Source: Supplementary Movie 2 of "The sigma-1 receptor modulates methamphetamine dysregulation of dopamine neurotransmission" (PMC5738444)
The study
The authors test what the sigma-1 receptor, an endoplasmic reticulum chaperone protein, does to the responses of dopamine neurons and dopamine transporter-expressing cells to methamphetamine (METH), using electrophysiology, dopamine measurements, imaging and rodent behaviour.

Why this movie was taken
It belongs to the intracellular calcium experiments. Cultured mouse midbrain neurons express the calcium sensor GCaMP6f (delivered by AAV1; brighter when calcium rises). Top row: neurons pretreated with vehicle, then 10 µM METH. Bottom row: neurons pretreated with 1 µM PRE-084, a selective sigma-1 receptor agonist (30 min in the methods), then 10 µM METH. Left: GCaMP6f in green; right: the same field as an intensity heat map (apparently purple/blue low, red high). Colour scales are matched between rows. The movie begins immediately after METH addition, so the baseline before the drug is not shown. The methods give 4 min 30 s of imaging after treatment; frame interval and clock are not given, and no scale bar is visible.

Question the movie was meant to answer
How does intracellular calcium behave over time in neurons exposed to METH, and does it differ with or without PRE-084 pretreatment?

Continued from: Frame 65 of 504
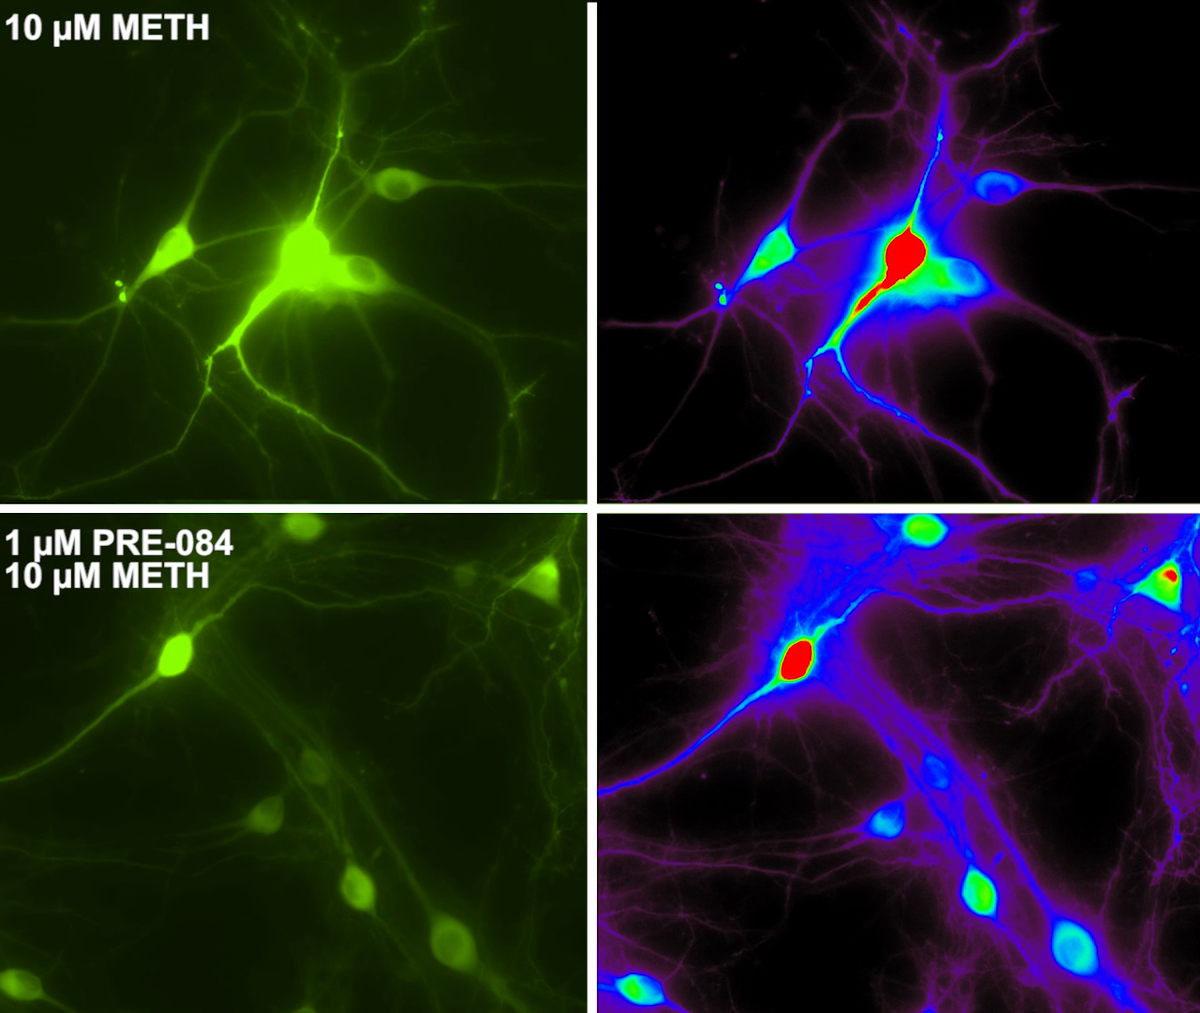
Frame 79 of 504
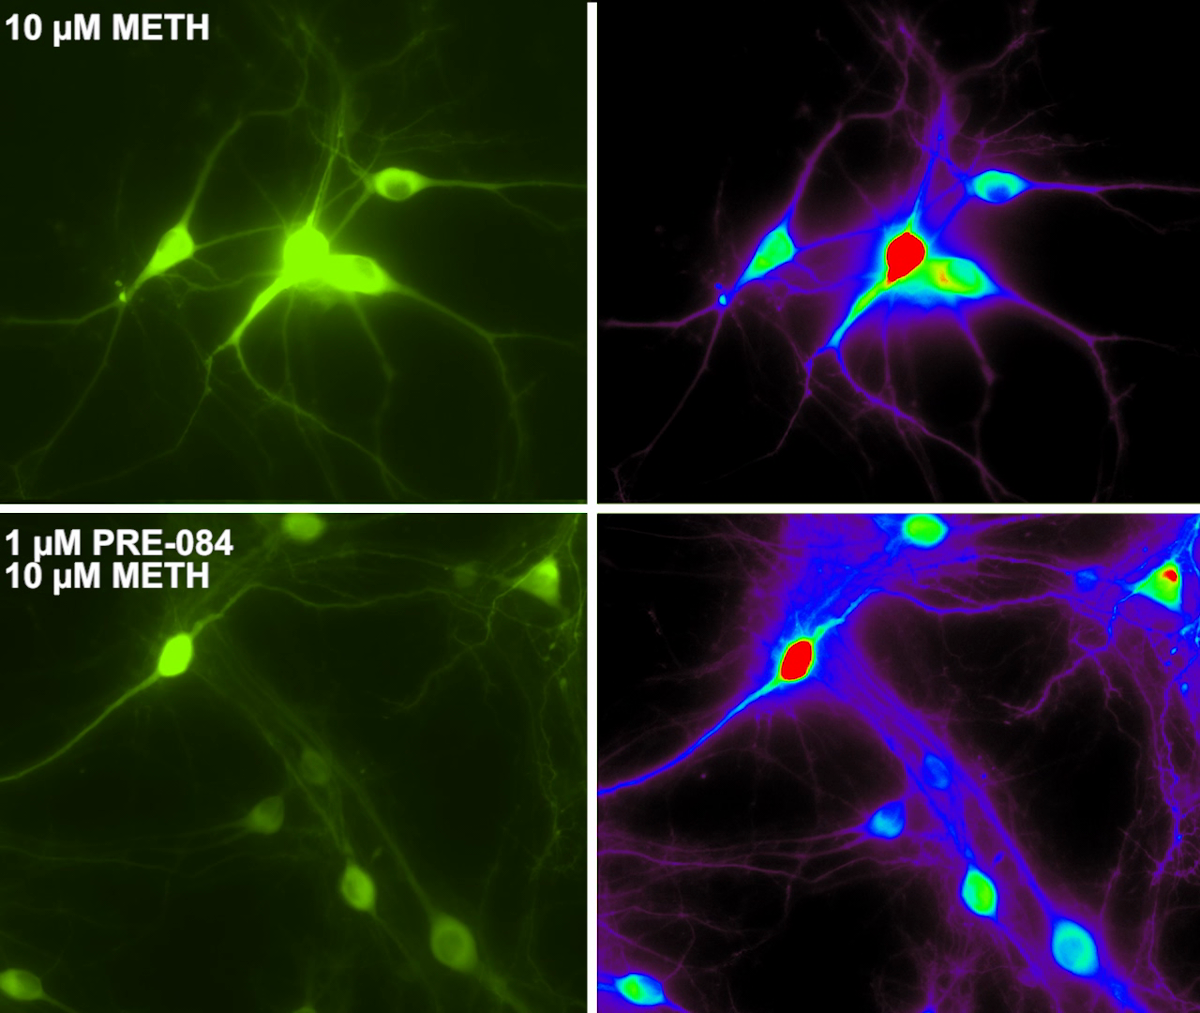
The vehicle neurons now part ways: the brightest cell recovers while its two partners load more calcium. Its proximal dendrite falls back below saturation within a few frames and its opposite dendrite, fine branches and edge neurite dim, which fits spiking that has slowed so that clearance wins. The small cell first peaks and sinks, then climbs in two bursts, at frames 73 to 74 and from 78, its long process brightening with each. The adjoining soma rises over the same two steps and slips less between them, reaching its highest level so far. It brightens even as its neighbour's dendrite fades, so glare is an unlikely cause.

The changing look of the neurite mesh is also biological: the sharp branches that fade belong to the brightest cell, while the softer ones that emerge across its opposite dendrite belong to the small cell.

The shared drive therefore binds the two partners more closely than it binds the brightest neuron, whose recovery ignores their bursts. The adjoining soma's smoother climb may mean it clears calcium more slowly, so that successive bursts add up.

The far neuron stays steady; the large PRE-084 soma rises a little further.

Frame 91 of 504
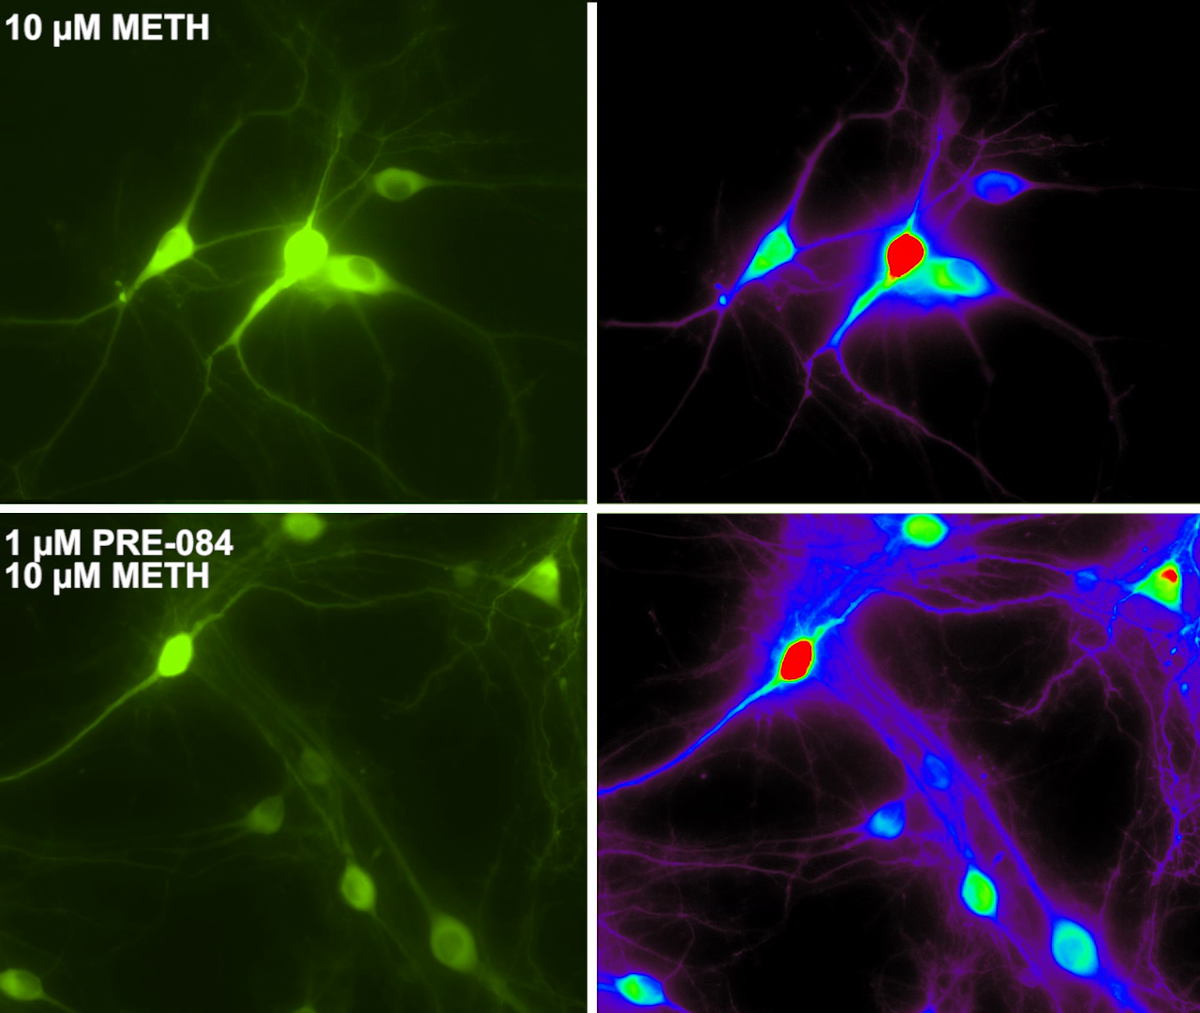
The two partner neurons now stop loading calcium and clear it together. The small cell rises once more, at frame 81, then falls steeply and settles into a slow decline, its cytoplasm dimming around the nucleus and its long process almost vanishing. The adjoining soma starts to fall a few frames later and more gradually, along with its process. Bursting has probably ended in both, leaving pumps, exchangers and organelle uptake to outpace entry. The small cell's faster fall may reflect less volume per membrane area, a lighter calcium load or a more abrupt end to firing.

This near-shared offset, after bursts that also came together, strengthens the case that the two partners follow a common drive. The brightest neuron had already dropped out, and its dendrites only go on dimming smoothly toward their starting level, its soma still saturated. Its clearance over many frames, with no interruption by the partners' last burst, is hard to reconcile with one drive for all three.

The far neuron stays steady and the PRE-084 cells change only slowly, so the vehicle field's distinguishing feature remains repeated, reversible transients in some of its cells.

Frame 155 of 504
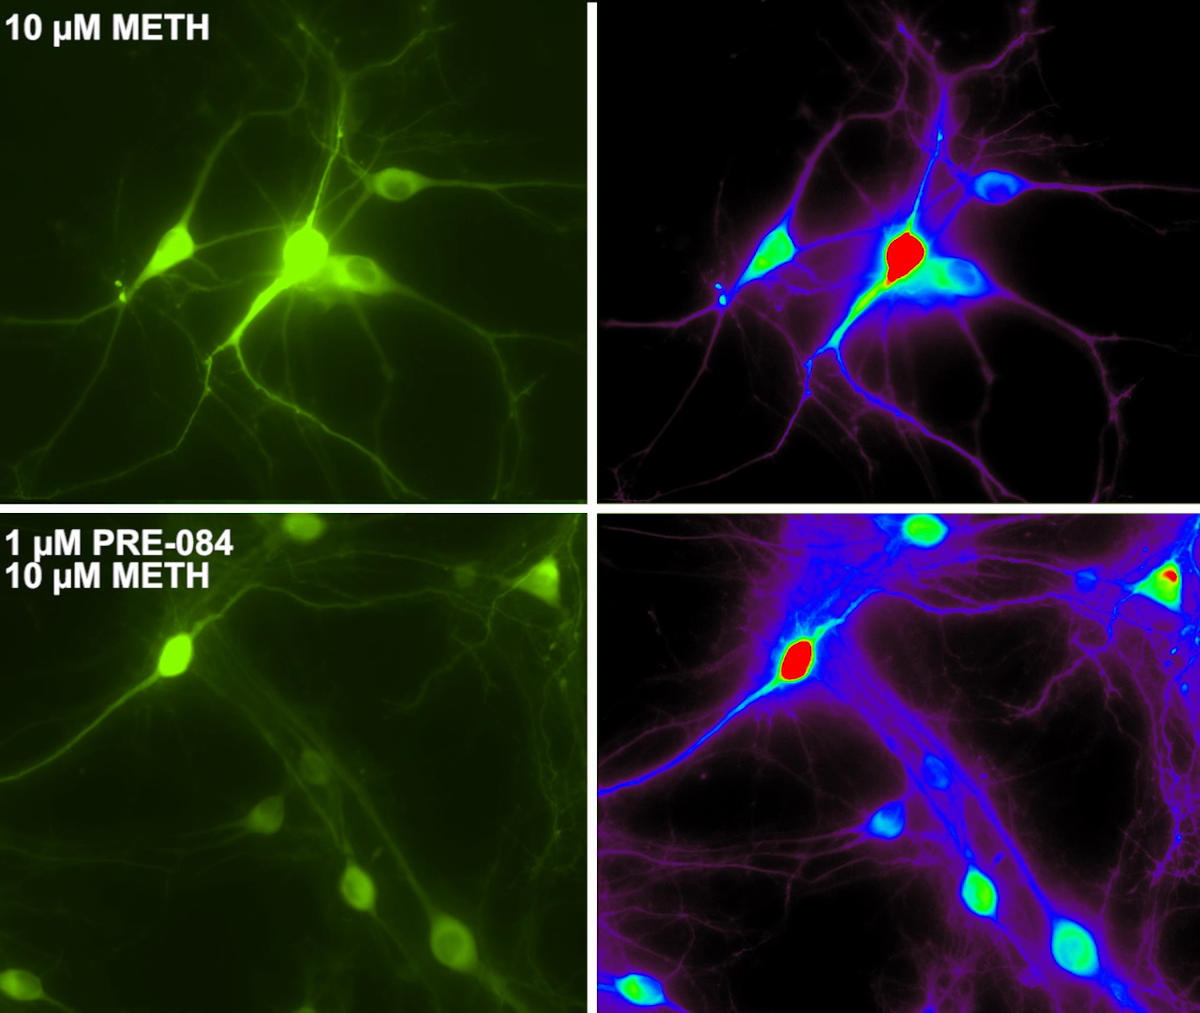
The vehicle partners fire two more shared calcium transients, everything goes quiet, and then the brightest neuron becomes active alone before they join it. At frame 93 the small cell and the adjoining soma jump together, and at 106 they do so again more weakly, while the brightest cell keeps clearing. By about frame 125 all three are low. At frame 136 the brightest neuron lights its proximal and opposite dendrites, fine branches and edge neurite, and holds this raised level for nearly 20 frames, in small steps that fit repeated bursts opening voltage-gated channels. The partners stay low through most of it, then jump together at frame 155 with their processes.

So long a lead makes simple one-to-one recruitment unlikely: strong firing in the brightest cell does not by itself drive the partners. They more likely share an input of their own, which may arrive independently or need the brightest cell's activity to build up.

The far neuron remains steady. In the PRE-084 field, one dim soma within the bundle makes a brief rise of about 13% at frame 105, with its process, and fades over some 20 frames: a small transient, but shaped like the vehicle ones. The large soma keeps rising slowly.

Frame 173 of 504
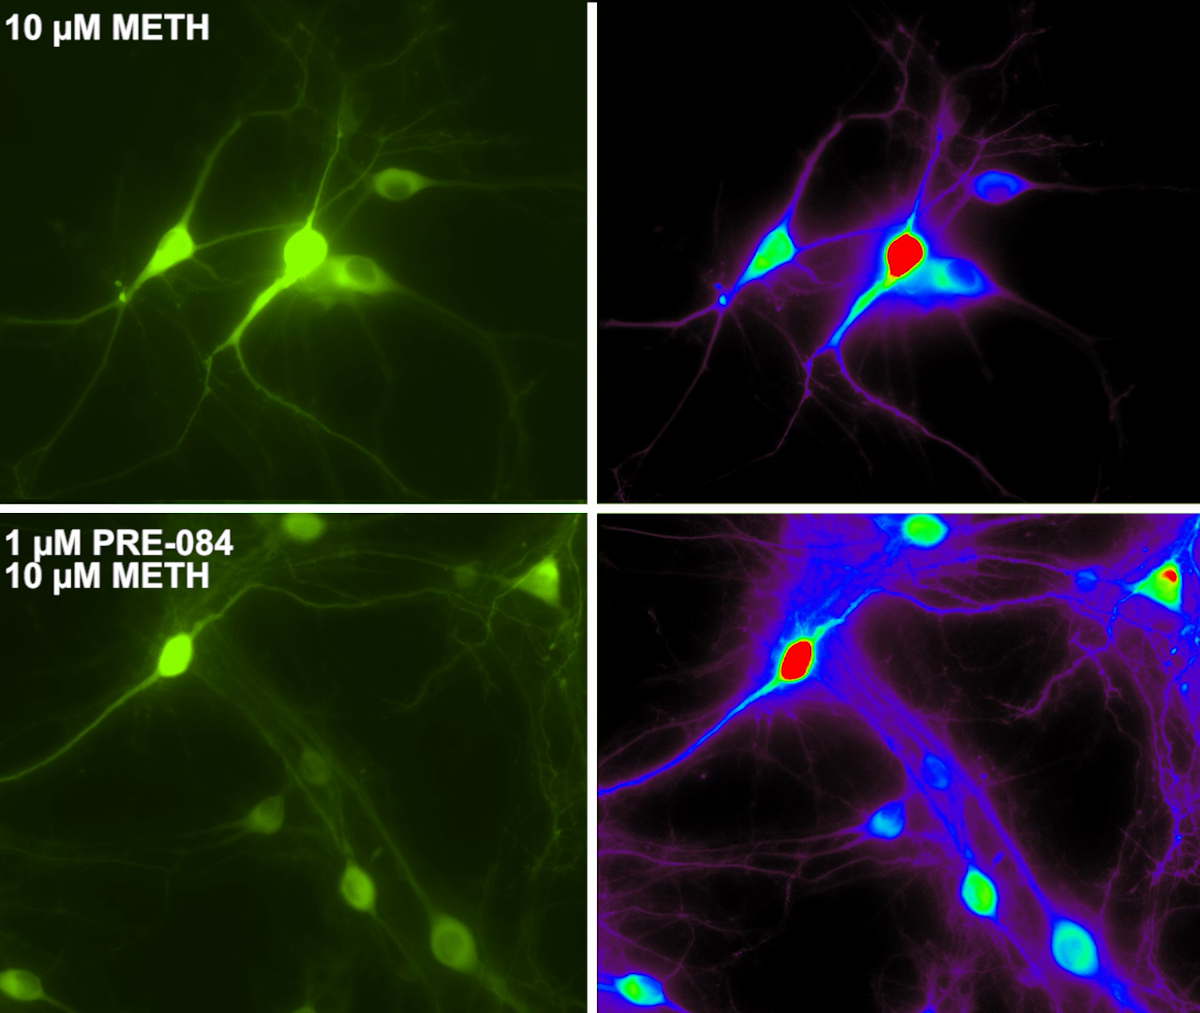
The brightest vehicle neuron clears calcium while its two partners fire a run of bursts, then recover together. Its dendrites hold their raised level for a few frames, then dim steadily, so its spiking has probably slowed. The small cell peaks at frame 156, falls almost to its quiet level, and jumps again at 159 and most strongly at 163, its cytoplasm brightening around the nucleus each time, before dropping below its starting level. The adjoining soma steps up in the same frames, but falls less between bursts, so it accumulates more and fades later with its process. It brightens while its neighbour's dendrite dims, so this is not mainly glare.

Matched bursts in the two partners point to common input, or tight coupling between them. Their different shapes need only different clearance or calcium load. Distal branches fade along with the brightest cell's proximal dendrite, so that decline is real recovery.

The far neuron and PRE-084 cells remain nearly steady, so the strong transients stay confined to the same three vehicle cells.

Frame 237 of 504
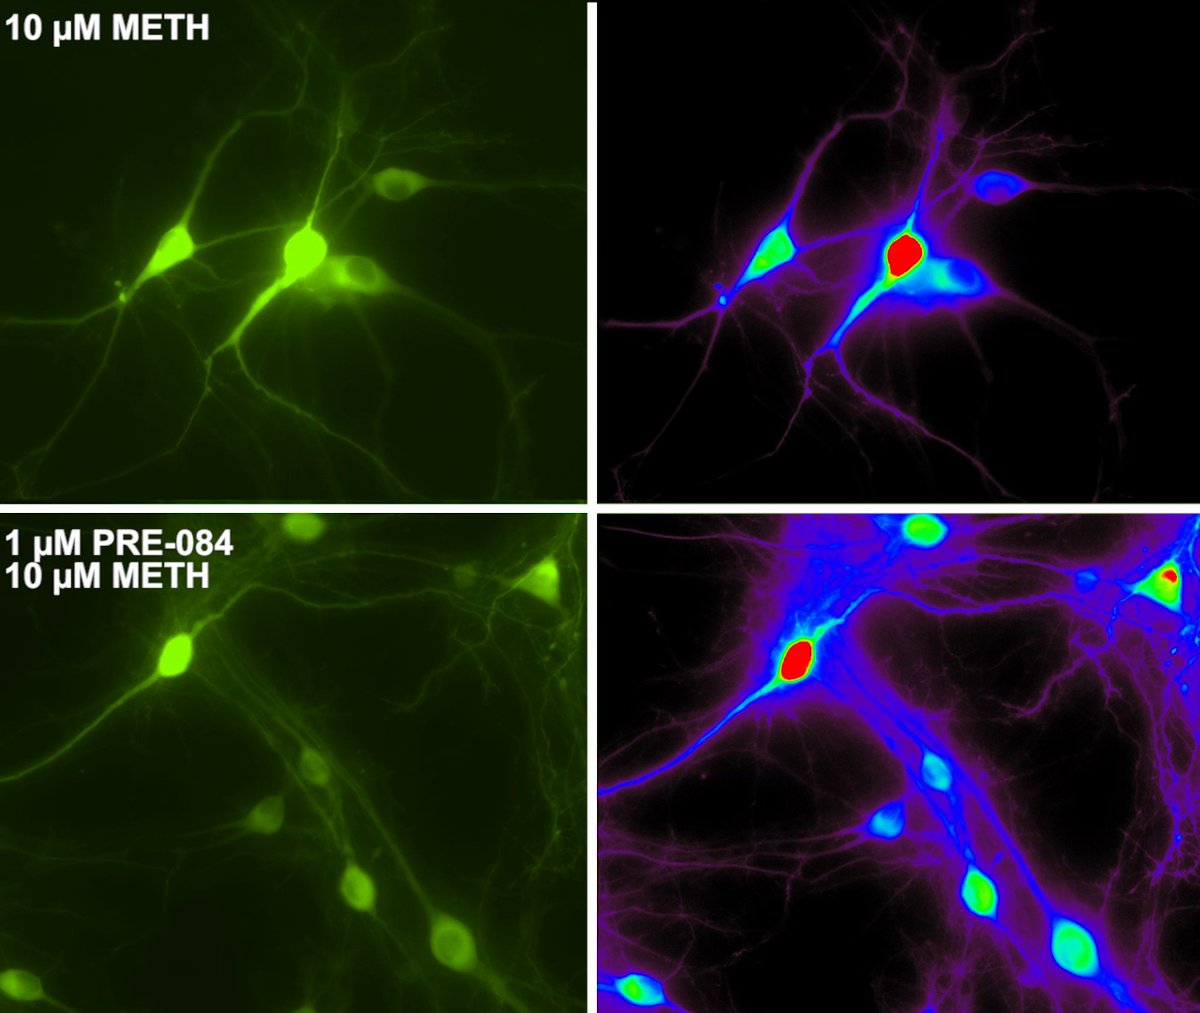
The vehicle partners keep firing shared calcium transients, at frames 178, 220 and 230, while the brightest neuron makes its own slower rises between them. The jump at 220 is abrupt: the small cell's cytoplasm, long process and short branches light up in one frame, with the adjoining soma and its process, after some 40 frames of near silence. The brightest neuron's proximal dendrite instead swells gently around frame 200 and again near 212, when both partners are quiet. This separates the cells into a tightly linked pair and a third cell on another schedule. Sparse volleys in the pair fit spike-driven entry followed by full clearance. The far neuron stays steady.

The PRE-084 field now shows its strongest calcium rise so far. The dim soma within the bundle climbs in steps from about frame 217, reaching roughly 50% above its quiet level at the end, together with its processes along the bundle. The brighter soma next along the bundle begins to rise with it, and the large soma has gained about 15% over the interval; the nearby dim neuron and the saturated cell do not follow. A stepped climb fits bursts arriving faster than calcium is cleared, perhaps with ER release added. PRE-084 therefore has not abolished calcium transients here.

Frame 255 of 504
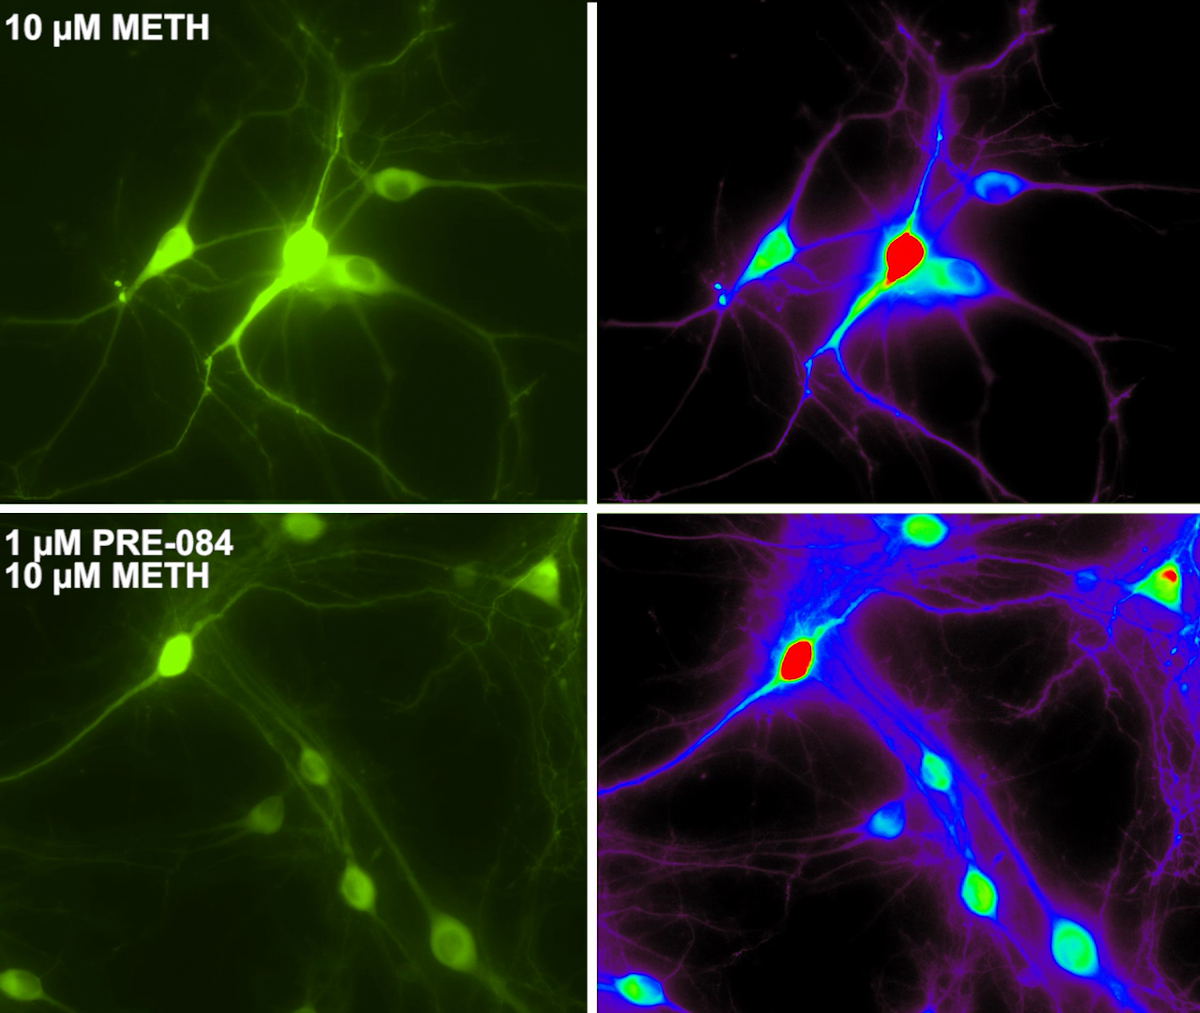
The three vehicle neurons begin another joint calcium event. The brightest neuron starts alone: from about frame 244 its proximal dendrite, fine branches and the beaded endings beside the far neuron strengthen and then hold while both partners stay low. At frame 254 all three step up together. The small cell's cytoplasm lights up around its nucleus and its long process reappears, the adjoining soma brightens with its process, and the brightest cell's saturated zone pushes into the dendrite's base. This again fits a volley of spikes opening voltage-gated channels, reaching a brightest cell that was already active. The jump is modest in the small cell, well below its earlier peaks, and the far neuron barely changes.

In the PRE-084 field, the active bundle soma keeps climbing to about 90% above its quiet level, with its processes, and the next soma along the bundle rises further with its own dendrites. The climb has no sharp onset like the vehicle jumps, so it is probably sustained firing outpacing clearance, or slow ER release. Two neighbours rising together suggests shared input along the bundle. The large soma and the nearby dim neuron hold.

